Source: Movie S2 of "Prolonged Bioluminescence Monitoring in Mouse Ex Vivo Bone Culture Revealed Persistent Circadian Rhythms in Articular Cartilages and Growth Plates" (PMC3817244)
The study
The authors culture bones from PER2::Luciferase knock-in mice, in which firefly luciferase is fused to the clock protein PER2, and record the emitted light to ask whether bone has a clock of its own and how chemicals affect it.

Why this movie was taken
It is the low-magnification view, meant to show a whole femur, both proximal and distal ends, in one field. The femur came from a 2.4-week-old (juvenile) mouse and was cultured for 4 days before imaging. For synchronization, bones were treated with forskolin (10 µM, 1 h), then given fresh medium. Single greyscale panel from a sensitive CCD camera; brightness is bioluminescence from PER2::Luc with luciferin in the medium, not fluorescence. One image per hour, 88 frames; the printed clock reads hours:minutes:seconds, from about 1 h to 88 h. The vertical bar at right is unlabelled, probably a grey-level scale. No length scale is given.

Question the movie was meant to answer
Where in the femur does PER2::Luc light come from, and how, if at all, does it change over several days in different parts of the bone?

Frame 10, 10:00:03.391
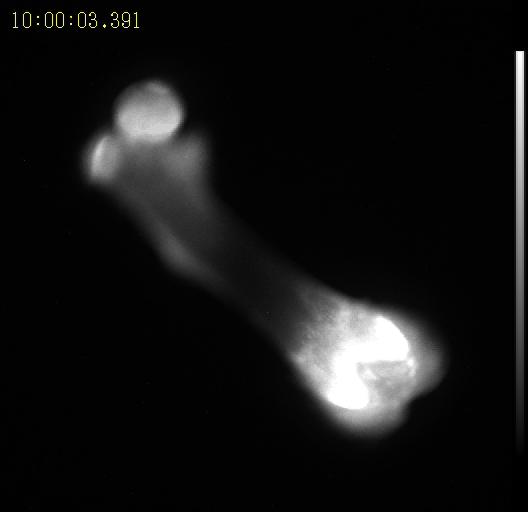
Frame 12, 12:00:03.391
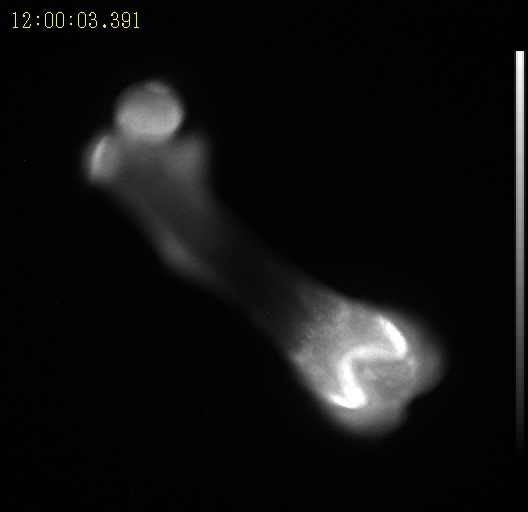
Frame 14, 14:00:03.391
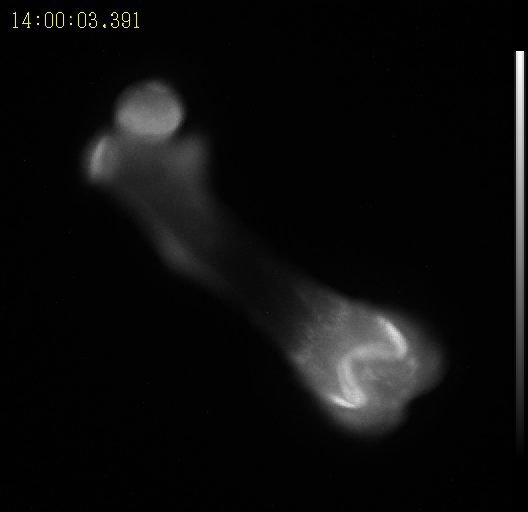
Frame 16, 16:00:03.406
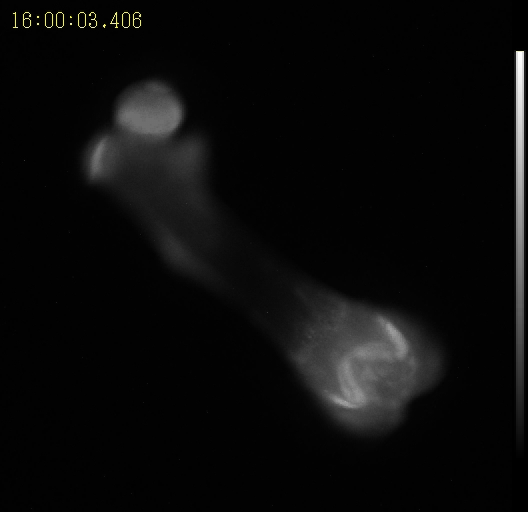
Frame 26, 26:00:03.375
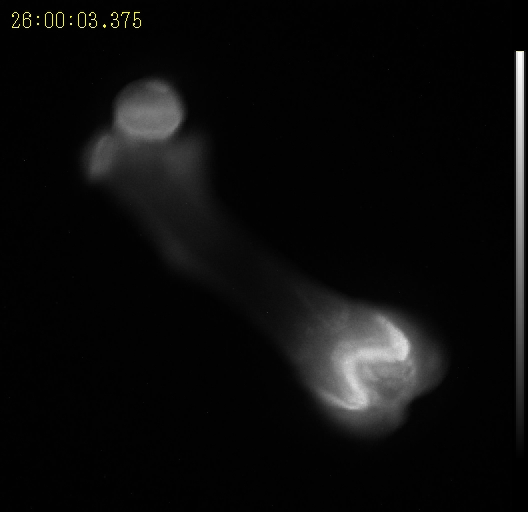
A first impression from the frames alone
The shaft's flank drifts steadily later than the growth plate, implying a longer local period. Seen, from the peak times in the notes: the flank lags the plate's middle by about 4-5 h at the second peak, 5-6 h at the third and 6-7 h at the fourth. At the first peak it turned at about 8 h against about 6 h for readable tissue near the plate. Inference: the two ran close together after forskolin and then separated by roughly an hour per cycle, as weakly coupled clocks of different period would. Small early lags growing with time are also indirect evidence that the treatment or medium change brought regions closer in phase, which matters because the movie has no untreated bone. The early lag is not zero, so a fixed delay is probably present too.

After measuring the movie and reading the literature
Shaft bump's daily rhythm drifts behind growth plate
In one cultured mouse femur (n=1), the daily clock glow of a bump on the shaft peaked about two hours after the knee-end growth plate at first and about six hours after it by day four, because it repeated more slowly over those days.

What is missing comes first: this is one femur, treated, for under four cycles. No replicate, vehicle bone or cut piece shows the region in question, so nothing here speaks for femurs in general.

A cultured femur carrying a light-emitting clock protein glows and dims daily. The first reader said a bump on the shaft's flank falls further behind the distal growth plate each day, and inferred a longer local period. The timing holds up; the explanation is partly secured.

The flank peaks at 8.1, 33.1, 58.0 and 82.6 h, the plate at 6.2, 28.5, 52.7 and 76.1 h, so the lag goes 1.9, 4.6, 5.3, 6.5 h. The plate saturates at its first peak, but unsaturated distal light peaks at the same time. The flank neither moves nor saturates, and light beside it is about 3% as bright. All 20 flank patches gained lag in both the first and second halves of the record.

Is this a longer period? Lag grew under all seven detrending methods. Against that, equal-period simulations with large residuals contain the turning-point slope in three of four methods. Whole-trace fits are stronger: the flank is slower by 0.6-1.3 h for fits starting at hours 14, 20, 26, 32 and 38, longer than all seven distal boxes each time, and the late-start intervals exclude zero. So it is not only a first-day effect, though the largest single rise in lag is on the first day, and absolute periods depend on where the fit starts. I favour a longer local period in this bone at 60%, and a slow resetting transient at 23%.

The flank lies in a graded late zone over the proximal shaft, and the femoral head seems fast and the greater trochanter slow, with some movement there. The adult distal end in the other movie stays in step. Weak coupling is unseen, since independent clocks drift equally well. That forskolin narrowed phases is untested.

The source text never mentions lag or period within the bone. Its Figure 3F plots the lesser trochanter separating early from the plate, without further growth at the last peak, and omits the flank. Its Figure 2 finds similar periods in separated proximal and distal ends, which cautions against a large difference. The nearest known paper gives a 0.6 h period gap between fracture site and growth plate; growing phase differences are known in forskolin-treated brain slices. This is a new case of a known kind. Replicate femurs, vehicle controls and cut pieces recorded beyond a week would decide it.

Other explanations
1. SLOW TRANSIENT after forskolin and medium change (23%): tissues relax toward a fixed delay. For: largest rise is in the first day; all regions' fitted periods fall with later start. Against: patch lag rises as much between hours 38-63 and 63-88 (median 1.2 h) as before (0.9 h), and the gap persists from hour 38. A transient longer than 88 h is not excluded.
2. TREND OR DAMPING BIAS (10%): decaying baselines move turning points. For: slope varies 0.45-1.25 with method; 3 of 4 methods fall inside the harsh equal-period null. Against: sign never changes; shared-period fit is 4.3 times worse for the flank; bootstraps exclude zero.
3. MIXED LIGHT from layers with different phases and decay (5%): widefield view of a thick bone. Against: subtracting adjacent shaft leaves 24.5-24.9 h. Not excluded.
4. SCATTER FROM THE BONE ENDS (<2%): early light from the distal end and femoral head cannot make a signal later than both; light beside the flank is about 3% of it.
5. DRIFT, SATURATION, CAMERA OFFSET (<1% for the flank): no motion or saturation; a background step near frame 74 distorts the dim mid-shaft.

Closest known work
NEAREST: PMC4772627 (opened, passages), same group's imaged PER2::Luc femurs. SAME: two regions of cultured femurs with different mean periods, fracture site 25.7±0.61 h, growth plate 25.1±0.20 h (n=10). DIFFERENT: healing callus, not intact flank; no lag followed over time in the passages read; it reports no obvious signal in the intact shaft of adult femurs.
PMC9578605 (opened, passages), rat SCN slices. SAME: forskolin-treated cultures show phase differences growing daily, with mapped short- and long-period regions. DIFFERENT: brain, and forskolin there desynchronises.
PMC3817244 (source, opened): see above.
PMC10646113 and PMC5749732 (abstracts only): loading resets skeletal clocks; coupling in peripheral oscillators.
LEFT AS NEW: a growing lag between an intact shaft region and the growth plate within one juvenile femur, n=1. Nine searches returned no such report; the Acta-type follow-up cited in PMC4772627 on PTH and the cartilage clock was not found in the open collection.

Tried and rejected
Scatter: halo, adjacent shaft and 3-10% plate subtraction did not remove the longer period. First detrending attempt crashed, rerun. Turning-point slopes alone not significant in 3 of 4 methods under a harsh null, so the case rests on whole-trace fits and patches. Suspicion that the gap fades with later start: rejected after fits from hours 32 and 38. Head and greater trochanter kept secondary because that end shifts. Fourth peak of dim mid-shaft rejected: background step near frame 74. Movie S1 late-minus-early map rejected: 24 h reference for a rhythm of about 26 h. S1's uniform phase may partly be scatter, so it is a weak negative.

